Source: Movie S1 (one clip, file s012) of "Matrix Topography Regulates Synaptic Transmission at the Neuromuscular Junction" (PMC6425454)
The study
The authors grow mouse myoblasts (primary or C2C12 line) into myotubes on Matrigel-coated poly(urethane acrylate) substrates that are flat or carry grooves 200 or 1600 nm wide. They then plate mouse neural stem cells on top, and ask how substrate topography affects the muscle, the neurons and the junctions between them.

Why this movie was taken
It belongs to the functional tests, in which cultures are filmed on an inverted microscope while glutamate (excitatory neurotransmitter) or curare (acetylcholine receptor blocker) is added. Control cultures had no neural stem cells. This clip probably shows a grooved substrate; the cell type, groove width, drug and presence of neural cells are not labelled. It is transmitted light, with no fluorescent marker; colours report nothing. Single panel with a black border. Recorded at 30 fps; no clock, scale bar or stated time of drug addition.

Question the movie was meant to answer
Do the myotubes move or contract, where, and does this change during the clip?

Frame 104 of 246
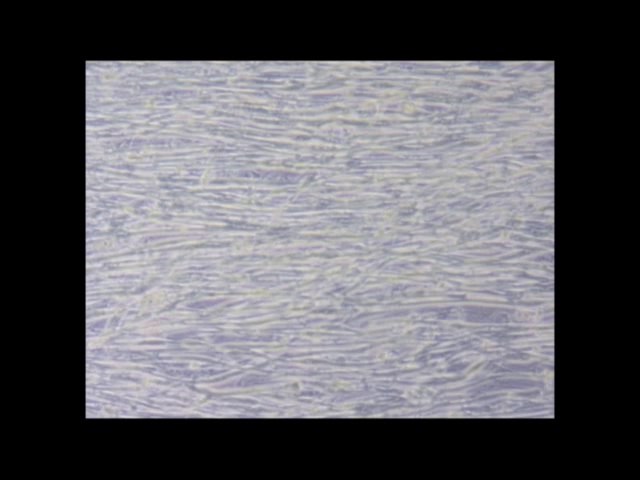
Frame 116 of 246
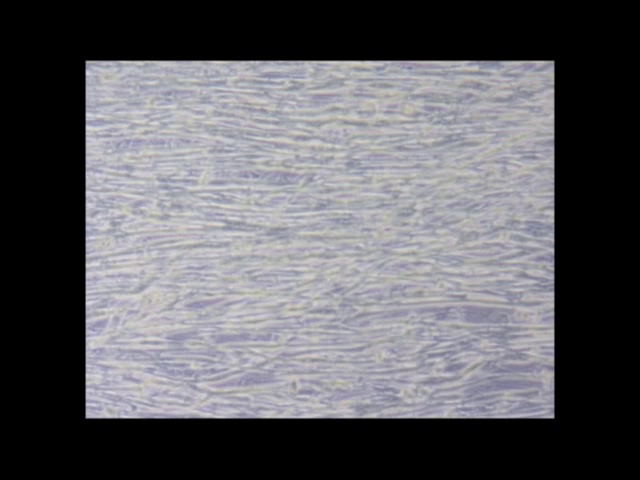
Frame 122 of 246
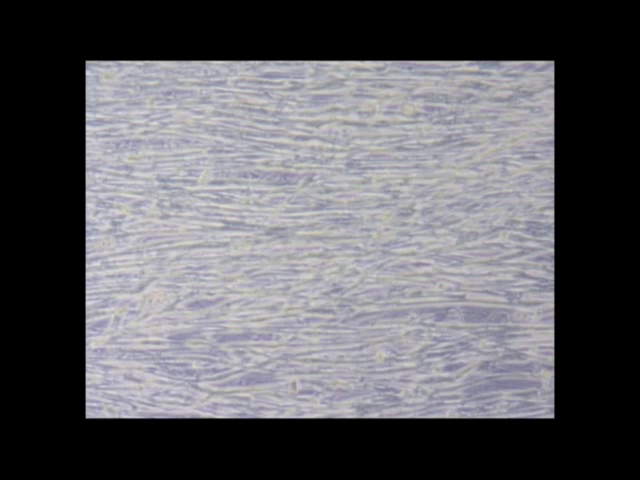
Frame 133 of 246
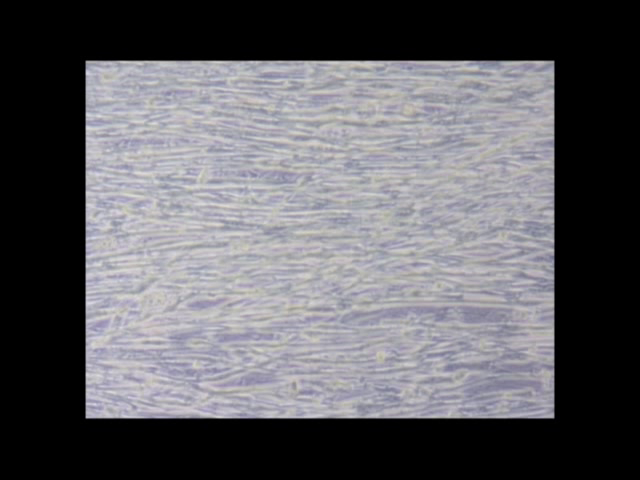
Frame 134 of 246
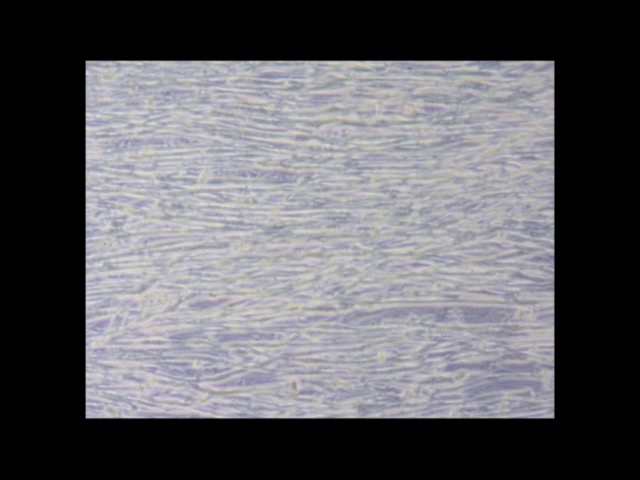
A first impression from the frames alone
One slow contraction wave crosses the myotube rows and is far slower than an action potential. Seen: lower rows are displaced first (about 3.2 s), the middle rows follow, and the upper strip's round cell is pulled only around frames 145-158, when the lower rows are already steady. Different rows move at different times, so this is not a stage shift. Known: skeletal myotubes do not normally conduct to their neighbours, and an impulse within one fibre takes milliseconds, so crossing many rows over about 2 s needs another carrier. Inference: candidates are a stimulus front advancing in the medium, successive activation by neurites or residual gap junctions, or each contracting row triggering the next. A solution front is the plainest explanation, because drugs were added in these tests. If it is a solution front, arrival time differs across the field, and a single-region contraction trace would misreport drug latency.

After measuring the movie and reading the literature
A straight contraction front sweeps a muscle sheet
In this lab-grown muscle sheet one nearly straight front of shortening crosses the whole field in about two seconds, far slower than a muscle impulse, and a similar front appears in one of five other movies; its cause is untested, but added solution reaching the cells is the likeliest.

What cannot be settled comes first: no dye, vehicle control, calcium signal or label exists, so the cause of the wave and the drug in the clip are inferred. What is seen is firm. In this one event, a line of shortening enters at the lower left at about 3.5 s and leaves at the upper right at about 5.6 s. Tissue ahead is drawn toward the line and tissue behind recoils. Arrival fits a tilted plane (R2 0.91-0.95) at about 200 px/s over 504 tiles; shuffling positions gave at most 0.025 for the displacement-based fit. The picture renews only five times a second, but the crossing spans about ten renewals. Rigid shift and focus are too small to produce it. Because shortening itself is sequential, this is not one contraction felt late through elastic coupling.

A muscle impulse would cross this field within one frame (established knowledge); here one row takes about a second. The reader's front also appears in 1 of 5 other movies: in s013 it is straight and runs along the fibres at 310 px/s, one to two seconds after a light flash and a jolt; the flash matches the drug arrow in Figure 8E. Fronts in 2 of 2 cases that are flat and not tied to the fibres suggest something outside the tissue. I favour a solution front that makes myotubes shorten locally, at about 60%.

Evidence against is real. The four other movies show none, and a 4 px wave injected into them was always detected. Three of these have a jolt suggesting liquid was added, so adding liquid is not enough. This clip has no jolt. A self-propagating wave (about 22%) stays open.

I first thought twitching stopped as the front passed. Activity does fall in 19 of 21 patches, but the stopping times do not follow the front (rho 0.22, p 0.34), so I dropped that claim and lowered the idea that curare briefly activates before blocking.

The paper does not mention a front. It pools six regions into one trace, where post-arrow spikes appear without comment. In s013 that spike coincides with a rigid jolt, so at least one plotted 'contraction' may be movement (inference). If arrival differs by about 1.8 s across the field, lags of 2 to 5 s may include delivery time (inference). The nearest paper opened reports calcium rising in C2C12 myotubes after fresh medium; the new part is the planar order of shortening. The decisive test is dyed vehicle against dyed curare, from opposite sides, with calcium imaging.

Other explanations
1. Self-propagating tissue wave: residual gap junctions, released ATP, or stretch triggering the next stretch of muscle (about 22%). For: tissue ahead is stretched before it shortens; most additions give no front. Against: flat fronts at unrelated angles to the fibres; no origin in view. Needs calcium imaging; cannot be run here. 2. Fluid push with elastic recoil (about 13%). For: s013 shows a jolt. Against: movement converges on a travelling line with opposite directions on its two sides and local shortening moves in order. Needs paralysed cultures; cannot be run here. 3. Successive drive by neurites (about 3%). Against: smooth front without jumps between fibres. 4. Simultaneous activation delayed by mechanical coupling (about 1%): contradicted by sequential shortening. 5. Stage, focus or codec artefact (about 1%): contradicted by checks. 6. A relaxation front: wrong sign, since tissue is pulled toward the side reached first.

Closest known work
Nearest opened: PMC6200277 (passages): C2C12 calcium signal rose immediately after adding fresh medium, unexplained. Same: adding liquid activates myotubes. Differs: no travelling front, no contraction map, no curare. PMC6444989 (opened, passages): glutamate then curare on muscle-motor neuron rings; curare halted contraction. Same: drug test design. Differs: no front or initial contraction in the passages read. Not opened, abstracts only: PMC12143780 (frog muscle, extending waves 5.35 m/s, action potentials 3.04 m/s); PMC12153901 (review of mechanically started calcium waves). That curare can weakly open embryonic-type receptors is recalled from older literature; two searches did not retrieve it. Left as new: the planar order of shortening across a myotube sheet, seen in 2 of 6 movies.

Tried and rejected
Rejected: 'twitching stops as the front passes'. Eight large patches suggested it, but over 21 patches last activity does not follow front arrival (rho 0.22, p 0.34), nor in s013 (7 patches, rho 0.41, p 0.36; 6 of 7 still have an active step late). Dense optical flow diverged at the edges. First tiles overlapped the black border; the grid was redone inside the picture. Brightening as an independent solution marker: drifts and fits worse. Whole-clip fit of s013 mixed jolt and front (R2 0.54); frames after the jolt only gave 0.93. No scale bar, so no speed in micrometres.

